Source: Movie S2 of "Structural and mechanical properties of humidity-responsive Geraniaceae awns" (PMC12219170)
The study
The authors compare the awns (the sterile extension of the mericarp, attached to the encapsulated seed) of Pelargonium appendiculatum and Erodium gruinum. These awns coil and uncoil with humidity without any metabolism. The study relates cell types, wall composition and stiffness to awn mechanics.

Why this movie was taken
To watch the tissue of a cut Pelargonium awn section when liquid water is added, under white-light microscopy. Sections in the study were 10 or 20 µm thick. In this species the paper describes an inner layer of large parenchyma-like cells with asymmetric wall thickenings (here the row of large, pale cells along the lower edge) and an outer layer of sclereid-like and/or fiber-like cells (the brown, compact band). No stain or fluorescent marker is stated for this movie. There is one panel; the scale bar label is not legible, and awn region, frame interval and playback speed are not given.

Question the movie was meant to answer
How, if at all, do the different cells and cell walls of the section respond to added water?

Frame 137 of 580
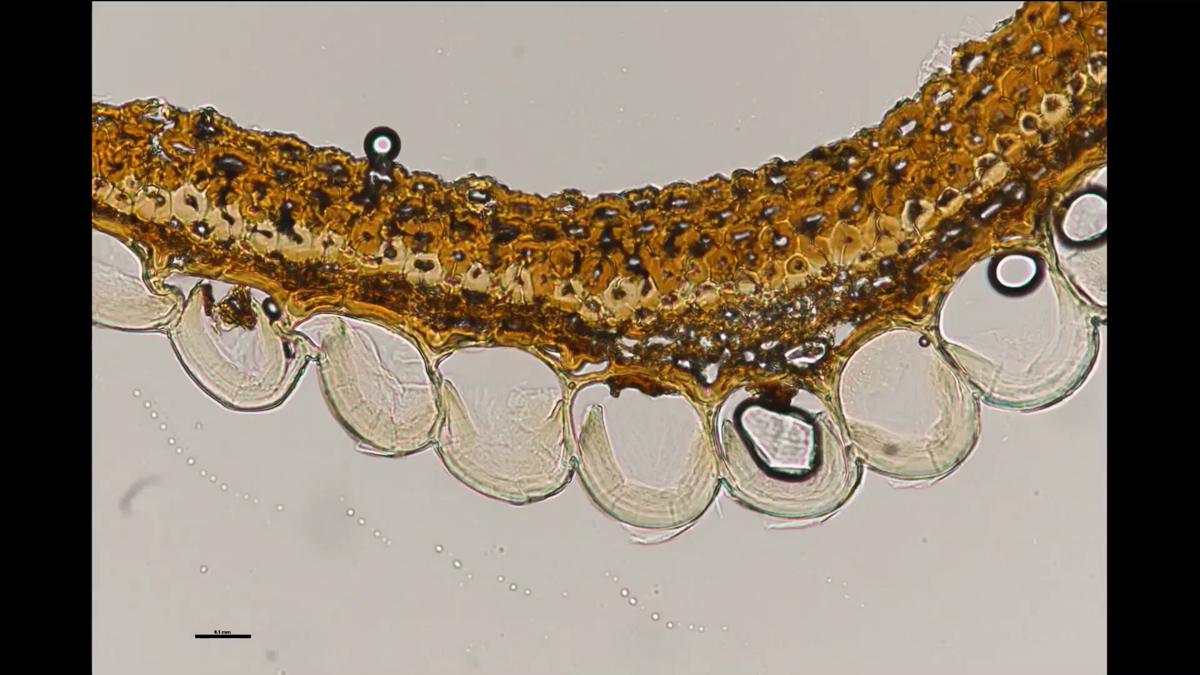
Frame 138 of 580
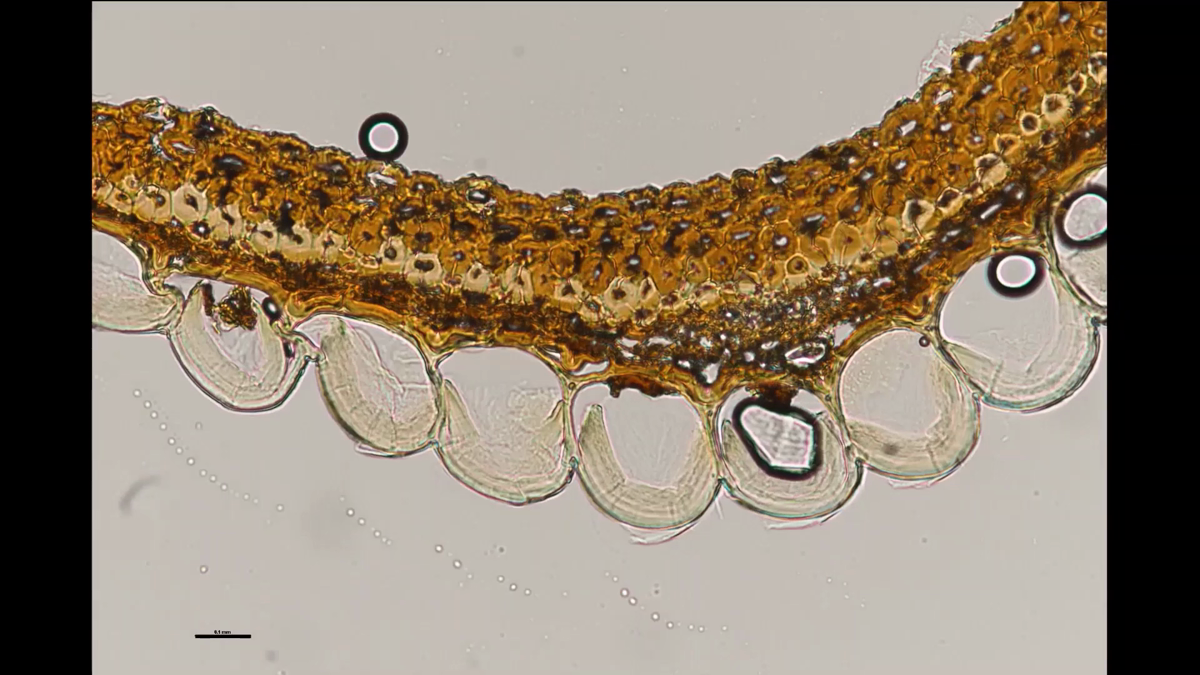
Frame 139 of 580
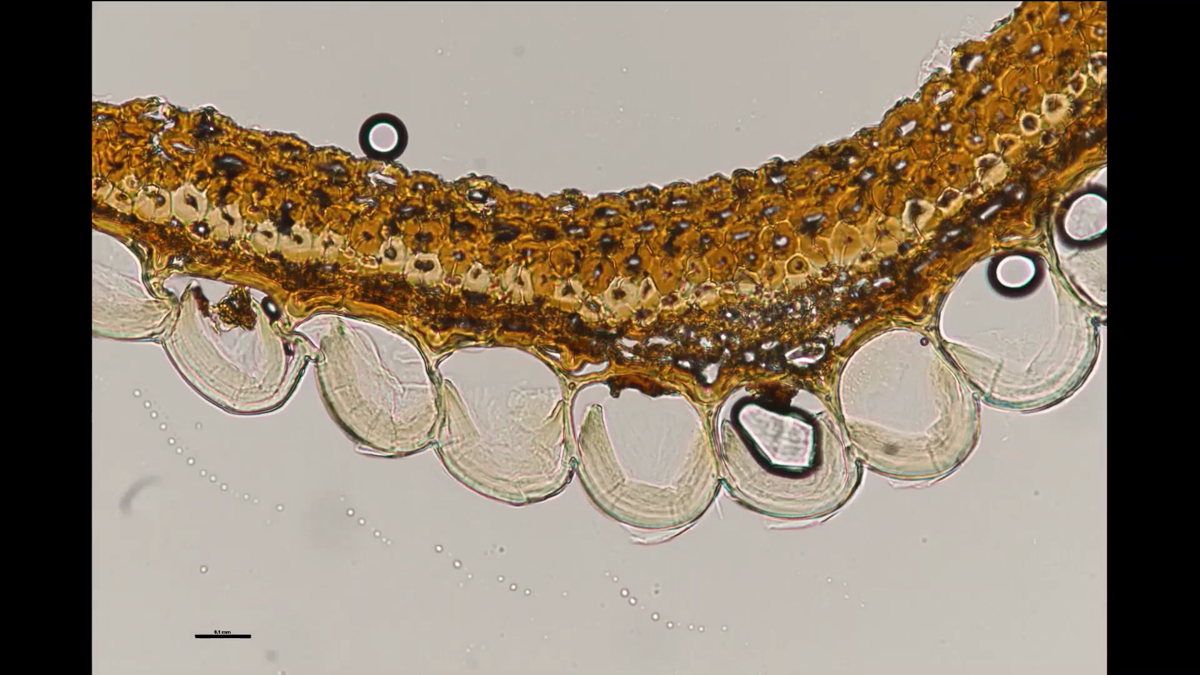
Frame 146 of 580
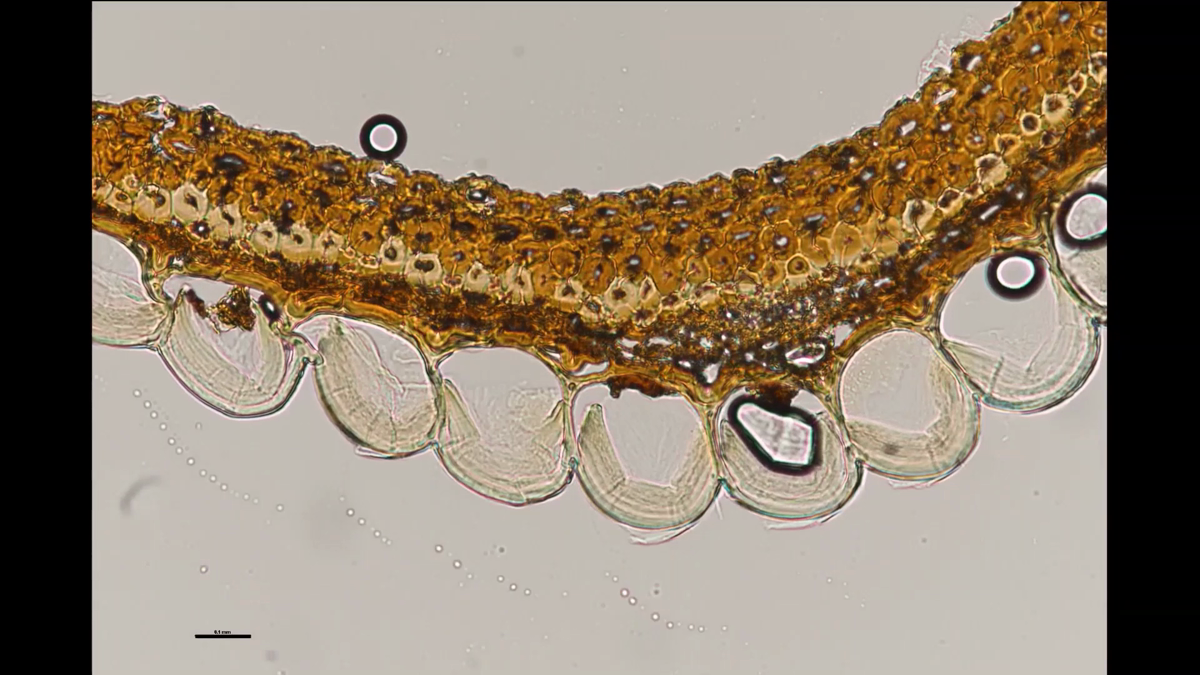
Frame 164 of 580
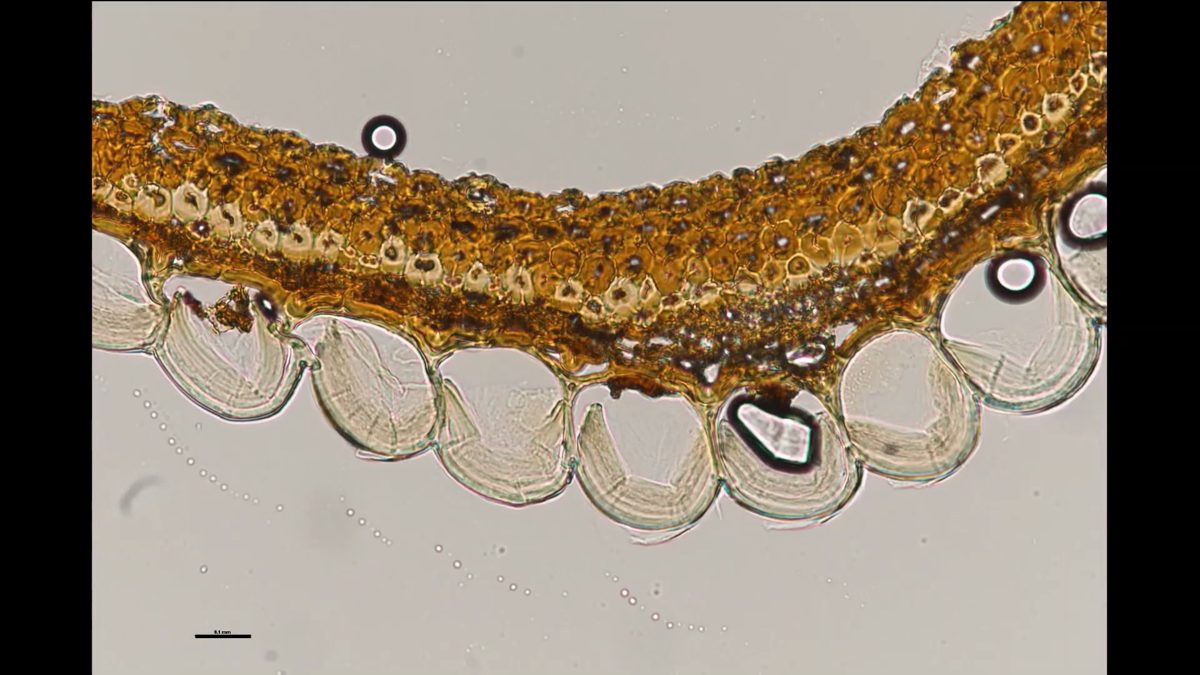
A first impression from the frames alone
Cup walls swell into the lumen while the free face stays nearly fixed. Seen: over 137-220 the lumen edge advances inward. In the middle cup the layer lines nearer the free face hardly shift, so most of the gain lies in the innermost layer. Established: walls swell mainly across their cellulose fibrils, and by an amount set by matrix content and restraint. Inference: the cup is graded, with a restrained outer part and a more swellable inner part. The background reports wall asymmetry but not a swelling gradient within one thickening.

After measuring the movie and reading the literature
Inner wall layers swell late in Pelargonium awns
In the two cup-shaped walls measured, the layers beside the cell cavity thickened more than the outer layers during the later part of wetting, but the first and largest step of swelling could not be followed and the cause is untested.

What cannot be answered comes first. Wetting happens mostly in one step between frames 136 and 137 [4], and the layers cannot be matched across it [25]. The film therefore does not tell how much each layer swells from dry to wet. What follows concerns only the tail after frame 137, in one section.

The large inner cells carry a thick cup-shaped wall. The first reader saw the cup grow into the cell cavity, mostly in its innermost layers. In the two cups named, that is what I measure. At the bottom of the middle cup, strain from rim to lumen is 4, 9 and 33-36%; on its left flank 5-6, 10 and 20-23%; in the rounded cup 6-8, 3-5 and 18-20% [34]. So the inner zone leads in 3 of 3 positions and 2 of 2 cups. About six more cups in view were not tracked to the lumen, and rough kymographs of two of them show outward motion of outer lines without a usable lumen edge [10]. 'Nearly fixed' fits the two cup bottoms but not the left flank, where the rim moves out by 2.5 px.

The background is steady to about 0.1 px [16]. The tracker separates synthetic uniform from inner-only strain [24], colour channels agree, and a video keyframe changes little [34]. It has errors near 1 px, one inconsistent point near the rim [24], and it probably undershoots the lumen edge, which looks nearer 8 px by eye [5, 10].

The inferred cause, a restrained outer and a more swellable inner part, is untested. The lumen side reaches 90% of its shift later than the rim in 3 of 3 positions, clearly in two [34], so the outer layers may simply have finished first. Geometry could add an estimated 15-18%, since the inner facet shortens by about 15% [5]; that nearly covers two positions, not the third. A pale strip in the rounded cup hints at a tilted slice edge [6]. I give an intrinsic gradient 0.3, a lag 0.3, geometry 0.2, an edge effect 0.15 and an imaging artefact 0.05.

The source paper, the nearest one opened, reports that these cells and walls expand on wetting [20, 35]; I found no measurement across one wall in the passages read. Its Figs 1-3 were seen whole [27-29], but enlargements and the supplementary images were not. A swellable layer inside a frame is described for ice plant capsules (listing only [37]). What remains new is small: uneven late strain across the wall in two cups. A repeat starting from dry, in humidity steps at high magnification, would settle it.

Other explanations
1. Lag, or missed early outer swelling (0.3): outer layers did most of their swelling in the 136->137 step, and the inner layers finished later. For: the untracked step is as large as all later gain [4, 25]; lumen side is later than rim at the 90% mark in 3 of 3 positions [34]. Against: half-times nearly coincide (139-145 in all positions), and in the middle cup bottom even the 90% marks are close [34].

2. Geometry and restraint with uniform material (0.2): the free surface faces the lumen, and hoop shortening adds thickness there. For: the inner facet shortens from about 51 to 44 px, read by hand from enlarged frames [5]; that could give about 15-18% extra by volume conservation (an estimate), close to 18-23% at two of three positions. Against: 33-36% at the third.

3. Section-edge effect (0.15): the free inner edge of the slice tilts or splays into the lumen. For: pale strip beyond the rounded cup's edge by 220 [6]. Against: the middle cup's edge stays sharp and tan [11]. Section tilt was not measured.

4. Drift, focus or compression alone (0.05): little room after [16, 24, 34], though debris contrast does fall [16].

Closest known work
Nearest paper opened: PMC12219170 (source; main passages). Same cells and same wetting expansion; left as new is only the uneven strain across the wall thickness in two cups, late phase.
PMC12399559 (passages opened [40]): wet-dry strain by volume correlation in sclereids and wood; similar measurement, different tissues, and no lumen-side gradient in the passages read.
Not opened, listing text only: PMC5091791 (ice plant capsule: highly swellable cellulosic layer in a non-swellable framework; same principle, different plant and a separate layer [37]); PMC5056167 (sesame fruit, grading across tissue [31]); PMC6093493 (elastic strain gradient across thick growing walls; growth stress, not wetting [39]); PMC10037692 (earlier Pelargonium appendiculatum work; could hold relevant data [38]); PMC7805895 (Erodium-inspired actuator [31]).
Because these were not read and classic coiling-cell papers did not come up, absence from print is not established.

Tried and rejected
Drift: rejected [16]. Compression: keyframe shift too small to explain 3-6 px [34]. Tracker bias to zero: synthetic uniform strain was recovered approximately [24]. Colour fringes: channels agree [34]. Not run: dry-to-wet layer matching (appearance changes completely [25]), tracking of the other cups, layer tracking in MOESM1 and MOESM8, section-tilt test. First script failed on a missing module [1]. On this review no calls remained, so nothing new was measured; I corrected my counts, the depth share (half, not 60-70%), the number of movies opened (4, not 5) and the timing evidence, and lowered the probabilities.

